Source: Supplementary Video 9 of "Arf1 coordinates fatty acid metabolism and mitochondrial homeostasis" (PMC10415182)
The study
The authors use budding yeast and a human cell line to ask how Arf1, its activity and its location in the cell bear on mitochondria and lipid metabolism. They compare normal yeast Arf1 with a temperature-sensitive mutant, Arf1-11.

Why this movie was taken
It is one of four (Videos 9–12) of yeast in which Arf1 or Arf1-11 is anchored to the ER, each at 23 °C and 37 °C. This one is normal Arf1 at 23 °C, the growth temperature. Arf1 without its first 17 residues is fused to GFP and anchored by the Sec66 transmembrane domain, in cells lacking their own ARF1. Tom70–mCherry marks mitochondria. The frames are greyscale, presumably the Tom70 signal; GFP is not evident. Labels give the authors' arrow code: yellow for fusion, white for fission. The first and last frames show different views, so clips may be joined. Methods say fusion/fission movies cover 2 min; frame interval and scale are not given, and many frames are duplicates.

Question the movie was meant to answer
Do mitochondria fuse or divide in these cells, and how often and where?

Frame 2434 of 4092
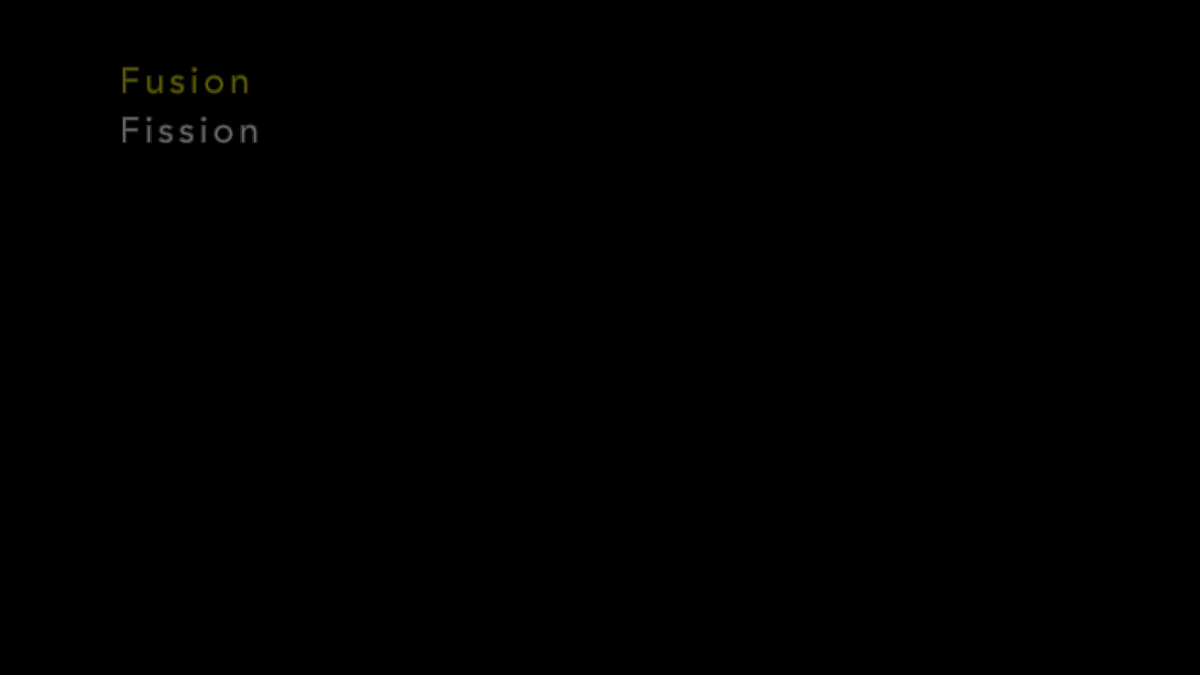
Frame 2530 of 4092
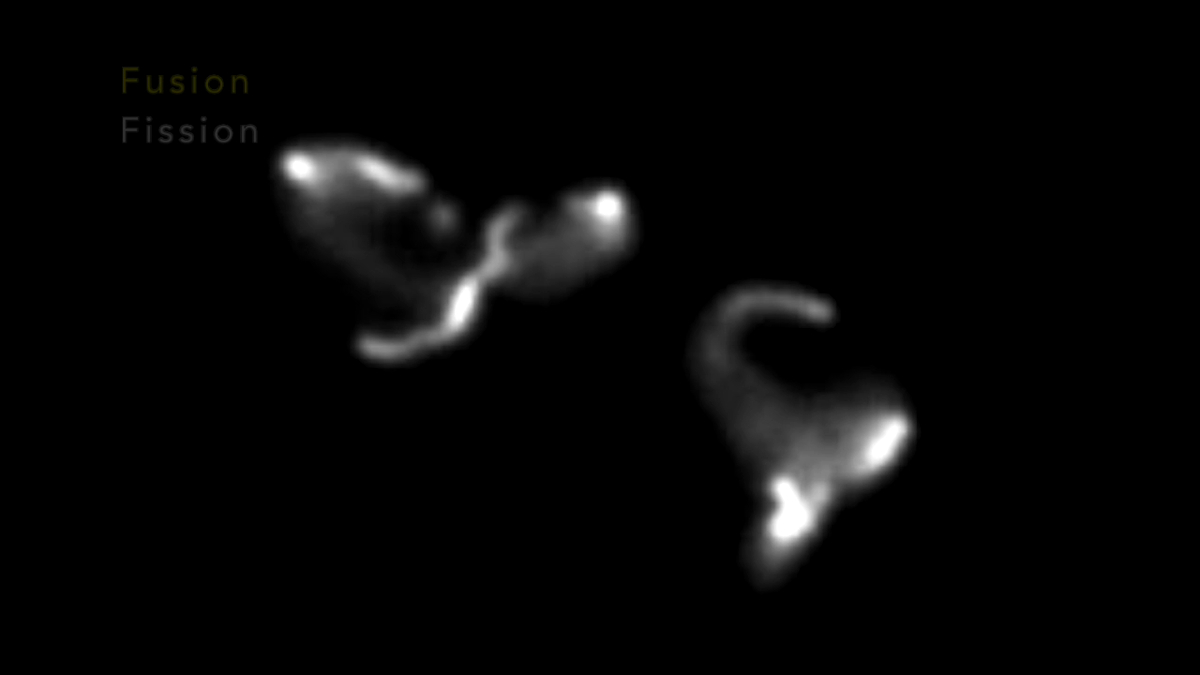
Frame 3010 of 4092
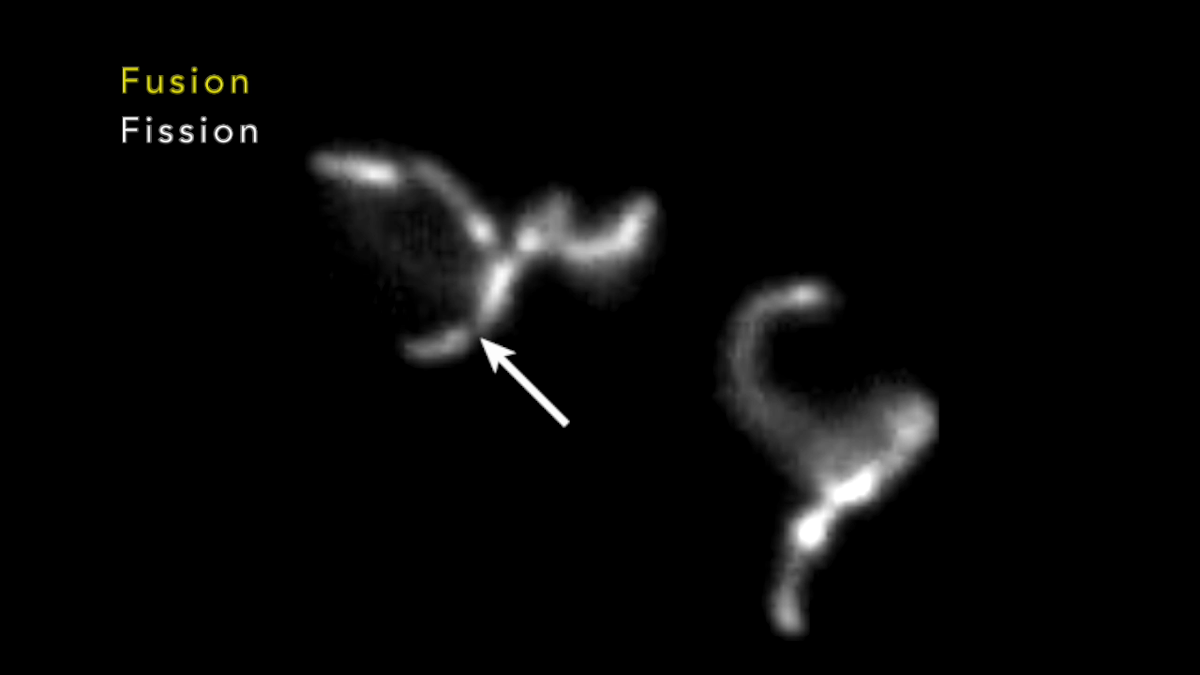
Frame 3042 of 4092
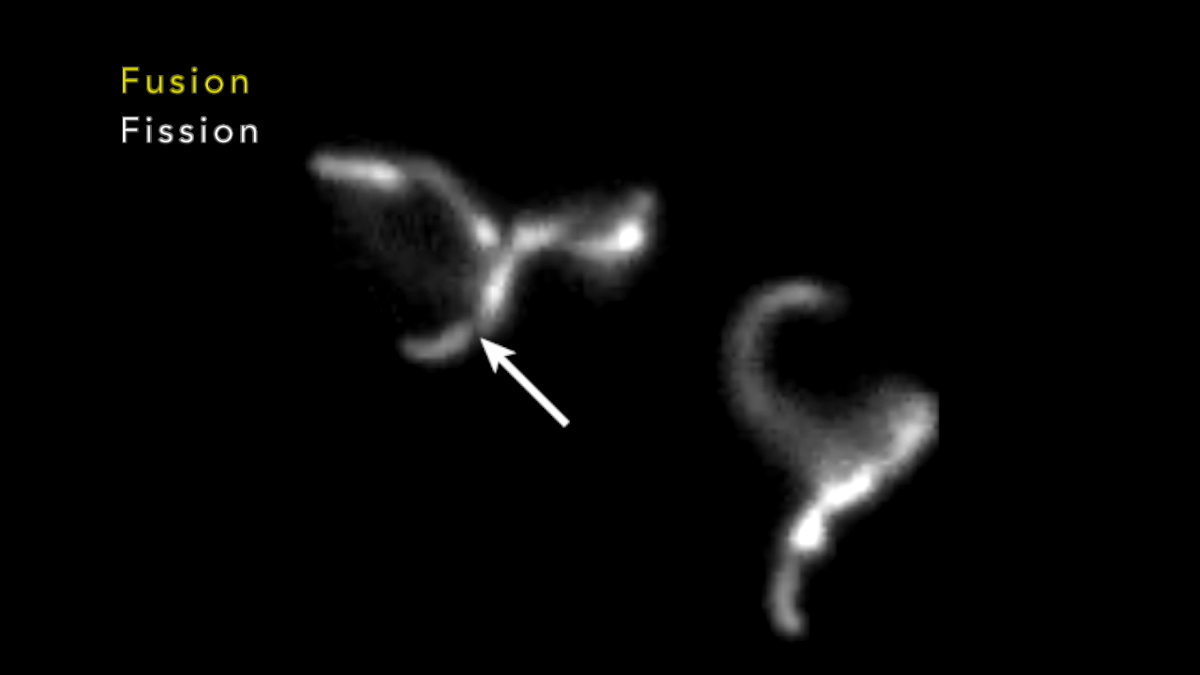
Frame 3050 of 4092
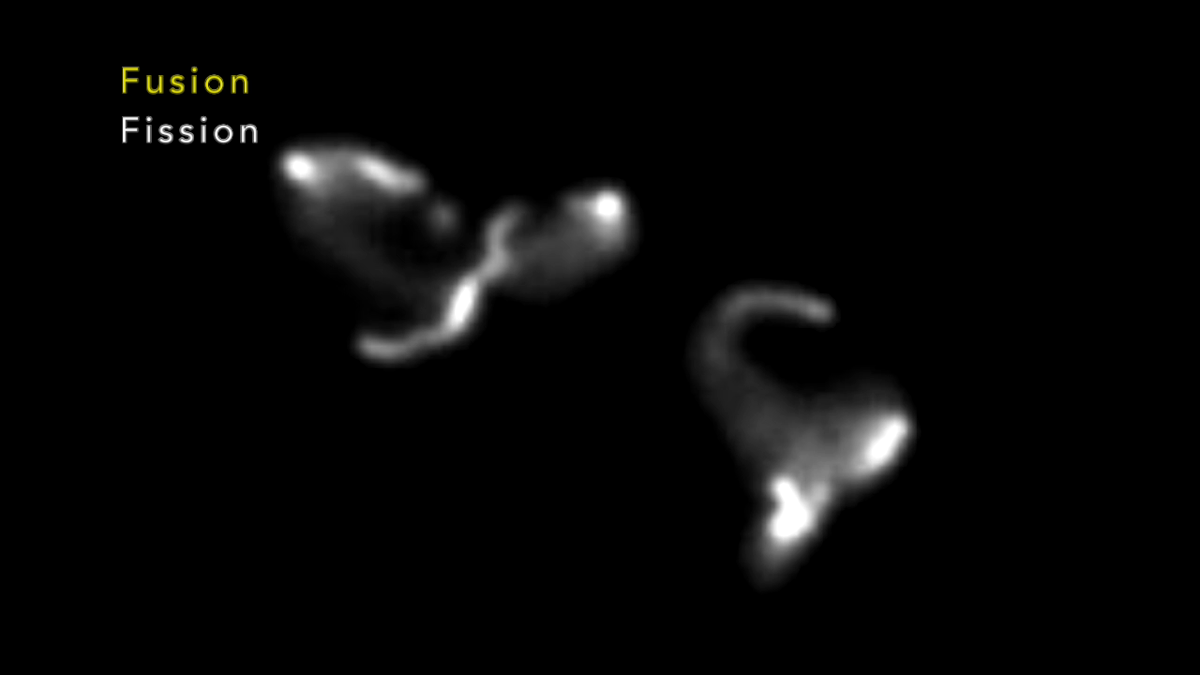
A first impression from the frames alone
The marked elbow fission is followed by unmarked tip-to-tip reconnection at the same site. Seen: the tubule is whole at 2890, shows a dark gap at 2999 (also 3435 and 3980 in replays), then a dim bridge at 3010 and 3042 (also 3530, 3544, 4058 and 4090). Ordering the replays by position in the clip suggests the open state occupies only about a fifth of it. The fragment stays beside its former partner and tilts back toward it. Inference: this is the reverse of kiss-and-run, a cut that may heal with the same partner. A tether, such as ER, cortex or an uncut inner-membrane strand, could hold the ends in register. If so, fission counts overstate lasting loss of connectivity. Two close tips blurred together, or a dip out of focus, are alternatives.

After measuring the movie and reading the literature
A cut mitochondrion comes back to its partner
In one yeast cell a mitochondrial tube marked by the authors as cut stays open for about a fifth of the clip, then its two ends meet again at the same spot through a dimmer bridge, but the film cannot show whether they really fused.

First the limit: whether the two ends fuse cannot be tested in this file. It needs z-stacks or a matrix-exchange assay.

In the third clip of Video 9 a thin mitochondrial end hangs from a brighter stalk, and the authors mark a fission at the elbow. The first reader saw the ends return unmarked, and the pixels agree. The clip has 61 distinct images, replayed three times. The weakest link between fragment and stalk is 0.68-1.0 of fragment brightness for 44 images, 0.43 at onset, 0.22-0.37 for 11 images and 0.54-0.62 for the last five. Fragment width and signal hold steady, and it tilts back to its former angle as the bridge appears. If the clip lasts the two minutes in Methods, the gap was about 22-24 s, an inference.

Several measurements speak against healing. The bridge stays below its usual level, the two parts never join at the higher threshold, and unfused tips about 16 px apart would give the same value in a simple blur model. I put re-fusion at 38%, unfused contact at 45% and a tubule never cut at 15%.

The behaviour recurs but is the minority: 3 of 13 marked fissions that I followed end joined to the same partner. The others are one in Video 10, where the link falls to 0.03-0.16 and returns to 0.39-0.72, and one in Video 1, where the authors mark fission and then fusion at what looks like the same neck. Ten do not end rejoined: three more in this movie, one in Video 10, two in wild type and four in ER-Arf1-11. Clips are selected, so this is no rate, and no link to ER anchoring follows. In Video 10 the link also flickers as low as about 0.3 before the long gap, which shows how weakly such values separate contact from continuity.

Fig. 4i plots only events per cell, and the passages that I read do not discuss pairs. Fig. 1 and Extended Data Fig. 1 show the unanchored strains. Elsewhere the sequence is known: fission followed by fusion was the most common pattern in HeLa cells (PMC3359327), and in yeast new tips normally take 15-60 s to separate (PMC3654481).

Verdict: a real re-meeting of ends, a known kind of event, with fusion and cause untested. It is a modest caution that a fission count in short clips does not measure lasting separation.

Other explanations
1) Unfused tips blurred together: about 45%. For: bridge level, blur model and the persistent gap at threshold 90. Against: nothing decisive. 2) Never cut, a thin or out-of-plane tubule throughout: about 15%. For: residual link 0.22-0.37; single view; in Video 10 the link also dips to 0.31-0.39 in images where the ends touch or part briefly before the long gap. Against: the blur model gives that residual for a true gap of about 22-29 px; steady fragment width and signal; independent turning of the fragment. Tom70 shows only the outer membrane, so inner-membrane continuity is not directly tested. 3) Replay, scaling or compression artefact: about 2%; order within one pass and steady brightness speak against it. Tether by ER or cortex is a possible cause of closeness, not a rival; untestable here.

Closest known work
Nearest: PMC3359327 (opened by keyword). Fission followed by fusion ('Fi-Fu', 'run and kiss') is the most frequent sequential pattern in HeLa (0.41) and MEF cells; an example splits at 45 s and re-fuses by 60 s. Same: the order and time scale. Differs: mammalian cells; that example also took in another mitochondrion. PMC3654481 (opened by keyword): yeast ERMES-marked division sites resolve into separate tips in 15-60 s, and separate neighbours can share an ER segment (shown around its gem1-delta data); no rejoining in the passages read. PMC9725753 (abstract only): fission and fusion machinery share ER nodes in mammalian cells. PMC3728513 (abstract only): yeast mitochondria cycle through fusion and fission continuously. Left as new: only an unmarked yeast example in an ER-Arf1 strain, with its open time.

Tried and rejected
A control trace of apposed tips in the right-hand cell of clip 3 failed twice because search boxes missed the tubule; not used. By eye that contact shows a dark seam at t22-t34 and later parts. In Video 10 the link measure runs 0.31-0.93 before the long gap and is 0.33 at t0, so about 0.6 cannot certify fusion and about 0.3 alone cannot certify a cut. The blur model is one-dimensional with an assumed stalk twice as bright as the fragment.

